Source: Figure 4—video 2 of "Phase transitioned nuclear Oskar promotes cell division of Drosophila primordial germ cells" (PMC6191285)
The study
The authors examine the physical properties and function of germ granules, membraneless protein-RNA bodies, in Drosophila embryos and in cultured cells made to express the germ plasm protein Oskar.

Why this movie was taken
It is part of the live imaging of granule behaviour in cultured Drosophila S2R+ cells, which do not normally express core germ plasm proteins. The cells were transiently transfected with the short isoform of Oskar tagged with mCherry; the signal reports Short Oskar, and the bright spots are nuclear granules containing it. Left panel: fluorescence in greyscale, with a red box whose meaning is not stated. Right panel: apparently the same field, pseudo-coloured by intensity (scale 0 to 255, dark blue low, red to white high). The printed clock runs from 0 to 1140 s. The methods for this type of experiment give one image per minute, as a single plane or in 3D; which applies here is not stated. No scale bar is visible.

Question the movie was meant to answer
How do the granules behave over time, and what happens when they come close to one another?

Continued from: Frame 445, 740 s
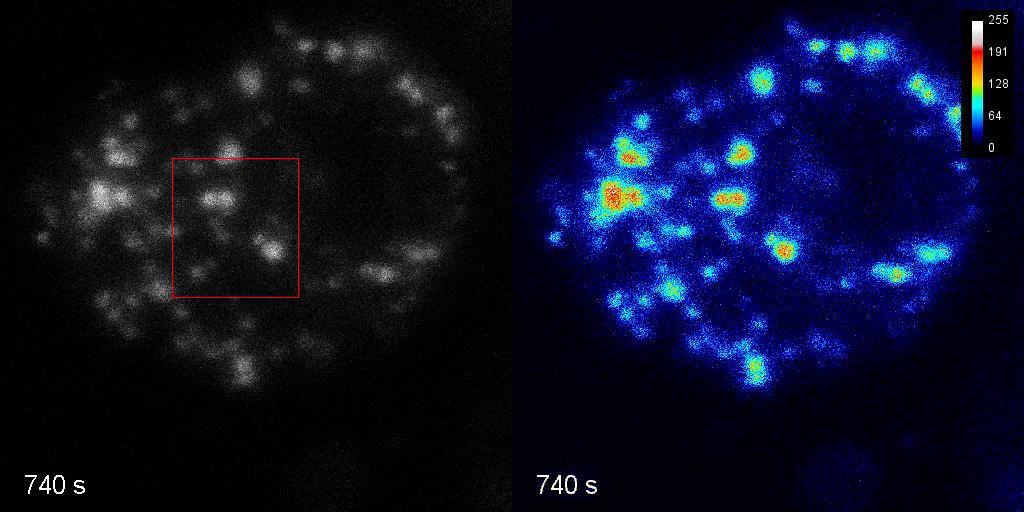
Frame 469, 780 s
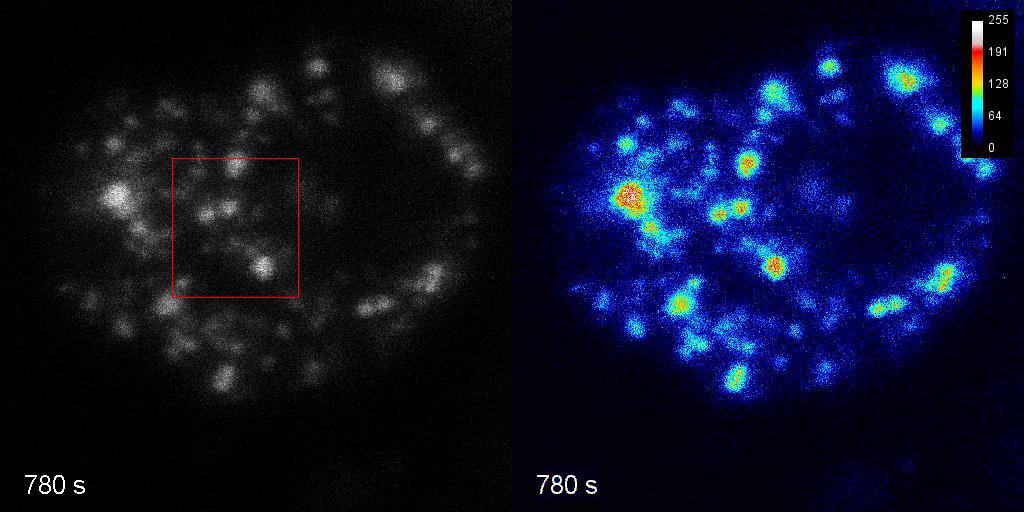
The nucleus now turns partly back, and the Short Oskar granules go with it while their contacts stay easy to break. Those at the upper edge move along it toward the far side of the Oskar-poor region while those at the lower edge move the opposite way, a rotation of roughly 6 degrees in 40 s and opposite in sense to the slower turn of the preceding minutes. A downward drift of the granules is shared by the neighbouring cell, so it is probably sample movement.

The pair beyond the Oskar-poor region smears at 760 s and reads as one round granule at 770 s, but is double at 780 s, so its apparent merger was probably overlap or defocus. The bump on the large granule stands apart at 760–770 s, with hazy signal touching the large granule by 780 s. The former chain's lower pair pivots but stays double.

Two candidate fusions remain: the brightest granule and its neighbour read as one compact body by 770–780 s, and the upper-edge row becomes one broad, rounder granule. Both need to persist to be convincing. Faint signal inside the Oskar-poor region is probably out-of-focus granules or weak Oskar there, so exclusion may be incomplete.

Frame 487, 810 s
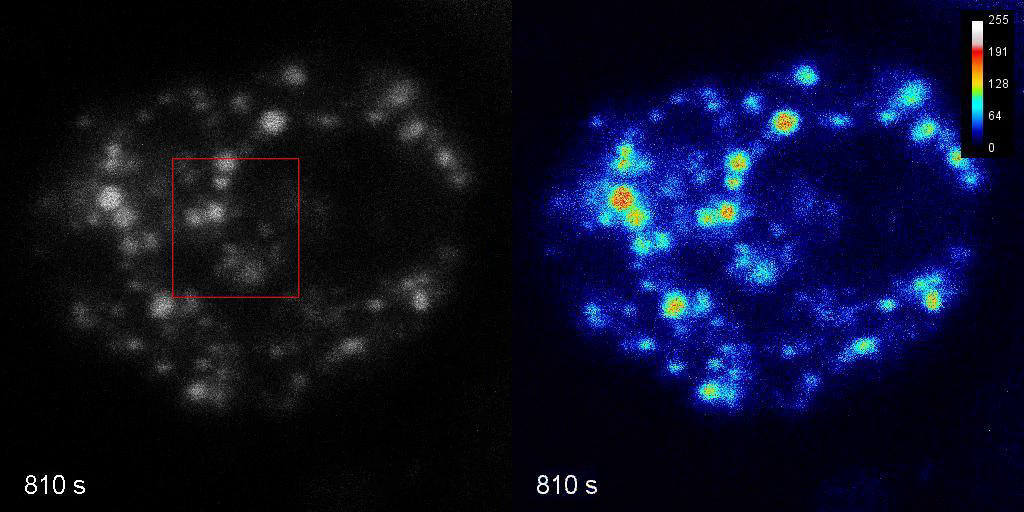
Neither candidate fusion I flagged at 780 s lasts, so the Short Oskar granules still behave as bodies that press together without becoming one. The brightest granule's compact shape resolves by 790 s into a bright peak with a neighbour attached, and the two are easily told apart at 810 s. The broad granule at the upper edge becomes lobed at 790 s, then spreads into a dimmer patch with a small peak beside it. Overlap in depth explains both better than fusion quickly undone.

The former chain gives the same answer. Its upper body separates into a large granule with a small one beneath it, probably the old bridge, and its lower pair stays double.

The large granule bordering the Oskar-poor region is compact until 800 s, then is replaced within 10 s by a dim, patchy cloud. Dissolution is possible, but loss of focus is likelier, since another granule on the same border sharpens meanwhile, as expected if the nucleus is tilting or deforming.

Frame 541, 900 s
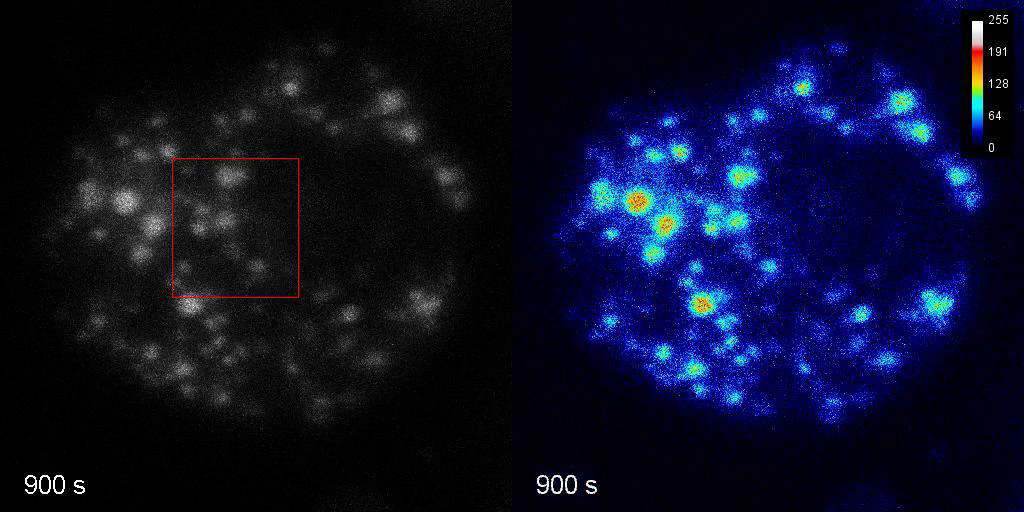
The large granule bordering the Oskar-poor region shows why dimming should not be read as dissolution here. Its patchy cloud persists at 820 s, a compact bright granule occupies the same border from 830 to 850 s, and by 860 s only haze remains there, which stays dim to 880 s. A granule crossing the focal plane explains this better than Short Oskar dispersing and recondensing within 10 s steps.

Contacts still do not end in lasting fusion. In the former chain, the upper granule and the small one beneath it read as a single round body at 840 s, but the body elongates, broadens and carries a side lobe by 880–900 s. That lobe may be the same partner pivoting around it, or another granule. The lower pair opens into three peaks, while the brightest granule and its neighbour press together at 820 and 870 s, then stand clearly apart by 900 s.

The ring of granules now bulges at the upper edge beside a shallow indentation, so nuclear deformation or a tilted section probably accompanies these rearrangements.

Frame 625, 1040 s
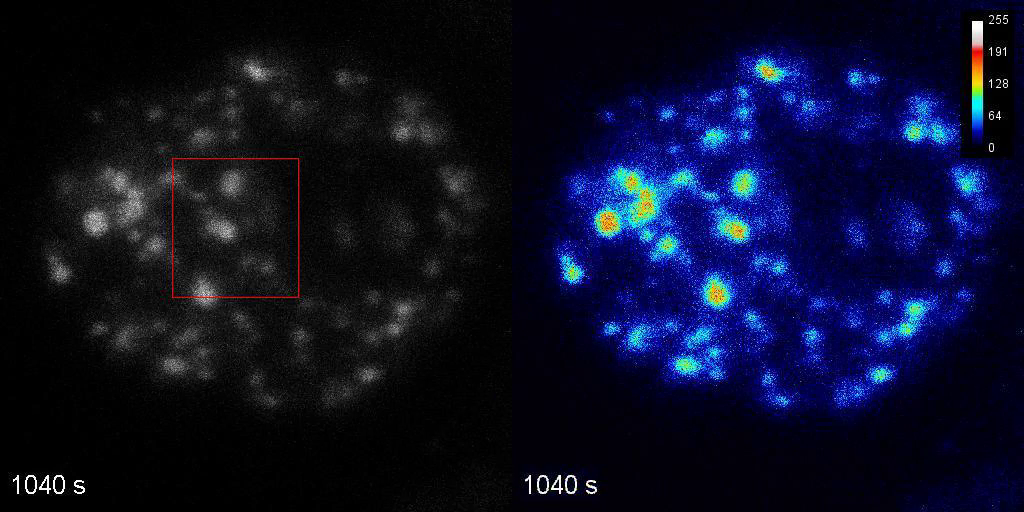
The former chain's lower group gives a candidate for true fusion of Short Oskar granules, but an incomplete one. Three peaks at 900 s, with a fourth lined up alongside at 940 s, draw into a tight cluster by 970 s. They become one bright body with a smaller lobe at 990–1010 s and a small round body at 1020 s, which is elongated again at 1030–1040 s. The compact body holds only about half of the light of the whole cluster, and the rest stays beside it as dim lobes and haze. Three granules have therefore not pooled their Oskar; at most two merged, and stacking in depth could look the same. Earlier blends came apart, and the return to an elongated shape weakens the case further.

Farther left, the bright granules crowd together from 940 s, but by 1040 s one round granule stands clear beside a lobed column that keeps several peaks, so contact there remains reversible.

The upper-edge indentation shallows as granules occupy it, suggesting continued nuclear deformation or tilt. Two faint patches inside the Oskar-poor region at 1040 s are probably out-of-focus granules, though weak Oskar within it is possible.

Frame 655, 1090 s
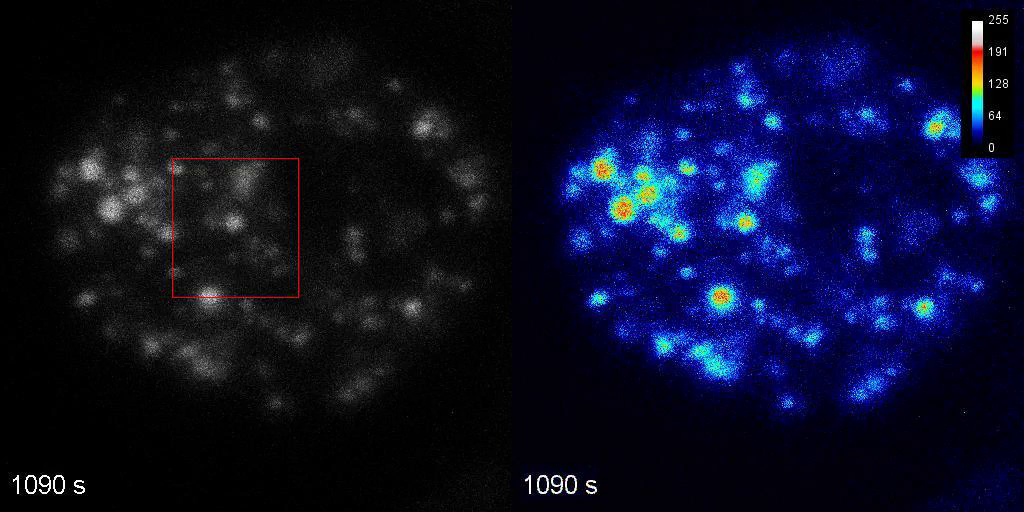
The strongest fusion candidate does not hold up, so Short Oskar granules still show reversible contact. The elongated granule in the boxed area, which I take to be the candidate from 1040 s, resolves into a bright body and a dimmer neighbour by 1060 s. By 1080 s the bright one is small and round, with dim peaks apart from it. Stacking in depth now explains the earlier blend better than slow coalescence. The granule at the box's lower edge grows a tail at 1080 s and is round again at 1090 s, too briefly to show fusion or fission.

Farther left, the lobed column compacts at 1070 s but splits into peaks by 1080 s, when a bright round granule, probably the one that stood clear, presses against it.

In the Oskar-poor region, a faint patch sharpens into a streak and then two small granules, supporting defocused granules over uniform weak Oskar; whether they lie within the region or across its surface is unclear. Meanwhile, the bright upper-edge granule disappears after 1070 s, consistent with continued tilt.

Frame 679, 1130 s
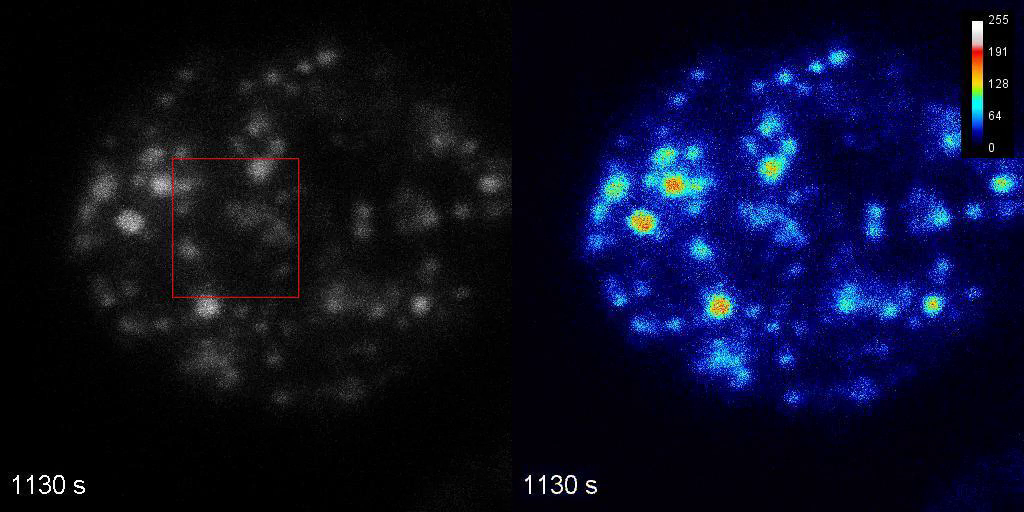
Short Oskar granules again separate after contact instead of fusing. The bright round granule that pressed against the left-hand cluster at 1090 s pulls clear by 1100 s and stays compact and rounded to 1130 s, without an obvious neck or tail. The cluster itself loses its peaks in a diffuse patch by 1120 s, then shows one compact, bright granule with side lobes at 1130 s. Condensation within 10 s is possible, but a granule coming into focus is likelier, because the boxed granule blurs away while the elongated one above it sharpens.

The pair at the Oskar-poor region repeats the lesson of earlier blends: it reads as one compact granule at 1110 s but as two from 1120 s, so it probably turned in depth.

Between 1120 and 1130 s the nucleus also begins to turn in the plane of view. Granules on its left, and the large one at the box's lower edge, move down while the pair and the granules at the opposite edge move up, a rotation of roughly 4 degrees in 10 s. Rotation, together with some tilt, therefore carries granules here, not simple drift.

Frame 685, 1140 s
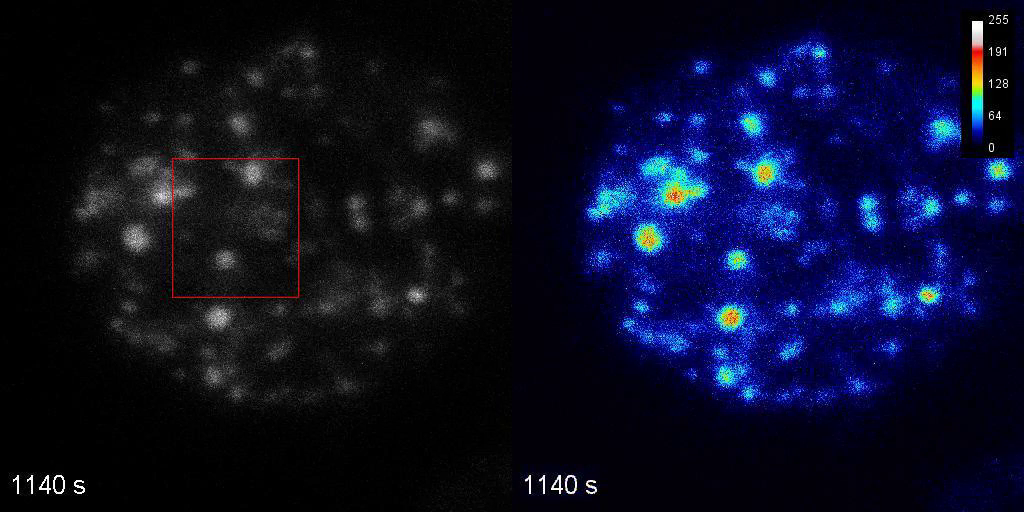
The nucleus keeps turning partly in the plane of view and carries the Short Oskar granules with it. Within 10 s those on the left move down, the large one at the box's lower edge moves down and right, those on the right move up, and those along the upper edge move left.

Some change in depth remains likely: a left-edge granule blurs while a diffuse lower group gives a compact peak. The small granule inside the box shifts farther than rotation predicts, so it either moves independently or is a different granule.

Contact still does not produce rounding. The left-hand cluster stays lobed, now linked to a granule above, while the bright round one remains clear of it. As the movie ends, dozens of granules persist and no fusion has held up convincingly. This favours adhesive, slowly relaxing bodies or chromatin tethering, but rare or slow fusion cannot be excluded.

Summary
Short Oskar forms many discrete, mostly rounded bodies in the nucleus of a cell lacking the core germ plasm proteins, so the other core components are not needed for assembly, though host proteins or RNA may contribute. Weak multivalent contacts probably hold the granules together. Condensation was already advanced at 0 s, and the number of distinct granules in view did not fall to 1140 s (roughly 50–75 in each image). Throughout, neighbours touched, formed chains, swapped partners and separated. The boxed chain assembled by 380–430 s, opened by 470 s, re-formed by 490–530 s and opened again by 540 s. Several pairs briefly looked merged (460, 770–780, 1020 s), then showed separate peaks again. Granules lined a large Oskar-poor region, most clearly at 810 s. The nucleus partly rotated and probably tilted or deformed, carrying granules along and through focus, so much of the brightening and fading probably reflects depth, not Oskar assembly or loss. Two sudden jumps (80–90 and 730–740 s) were shared by the neighbouring cell and are probably sample or stage movement.

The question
The movie answers partly. Granules are mobile, keep compact shapes and contact one another repeatedly, but I saw no convincing fusion that lasted. The boxed chain (380–570 s), the brightest granule and its neighbour (770–810 s) and the 990–1040 s candidate, which held only about half of its cluster's light and resolved by 1060–1080 s, show this best. Yet Short Oskar granules can fuse: in the study's companion movie of another S2R+ cell, two granules in contact become one round body between about 10 and 12 min, carrying roughly the sum of their light, and stay single to 20 min, while a second pair touches for most of that time and still shows two peaks at 18 min. Contact is therefore not sufficient, and fusion is selective or slow. Adhesive, slowly relaxing bodies or chromatin tethering fit this cell better than fluid droplets that coalesce quickly. Blending followed by separation could still be brief fusion and fission, or overlap in depth. Contact behaviour alone does not reveal exchange; in the companion bleaching movie one large granule regained about a third of its lost signal within 52 s, so part of the Oskar there exchanges even though shapes relax slowly here.

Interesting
1. Granules border an Oskar-poor region (810 s). The nucleolus or dense chromatin might exclude them. I am fairly sure of the depletion but unsure of the region's identity; faint signal inside may be out of focus, and small granules sharpen there or across its surface late on (1090–1140 s). Three-dimensional imaging with fibrillarin, DNA and lamin labels would test this.

2. The nucleus turns to and fro: some tens of degrees one way between about 270 and 570 s, roughly 6 degrees back at 740–780 s, and the first way again at 1120–1140 s. Granules move along shared arcs, suggesting that chromatin carries them. I am fairly confident of the reversal, less of the exact angles, since tilt and deformation also occur. Tracking labelled chromatin and lamina with Oskar, then perturbing microtubules or actin, would separate nuclear from granule motion.

3. Large and small granules coexist to the end without obvious coarsening, despite repeated contact. Stiff interiors, surface layers or chromatin barriers could slow merging; simulations of nucleoli predict that a chromatin network hinders droplet coalescence (PMC8613291). Confidence is low to moderate, because focus affects apparent size and 19 minutes is short. Fast volumetric tracking, photobleaching part of a granule and pairing differently photoconverted granules would test exchange and mixing.

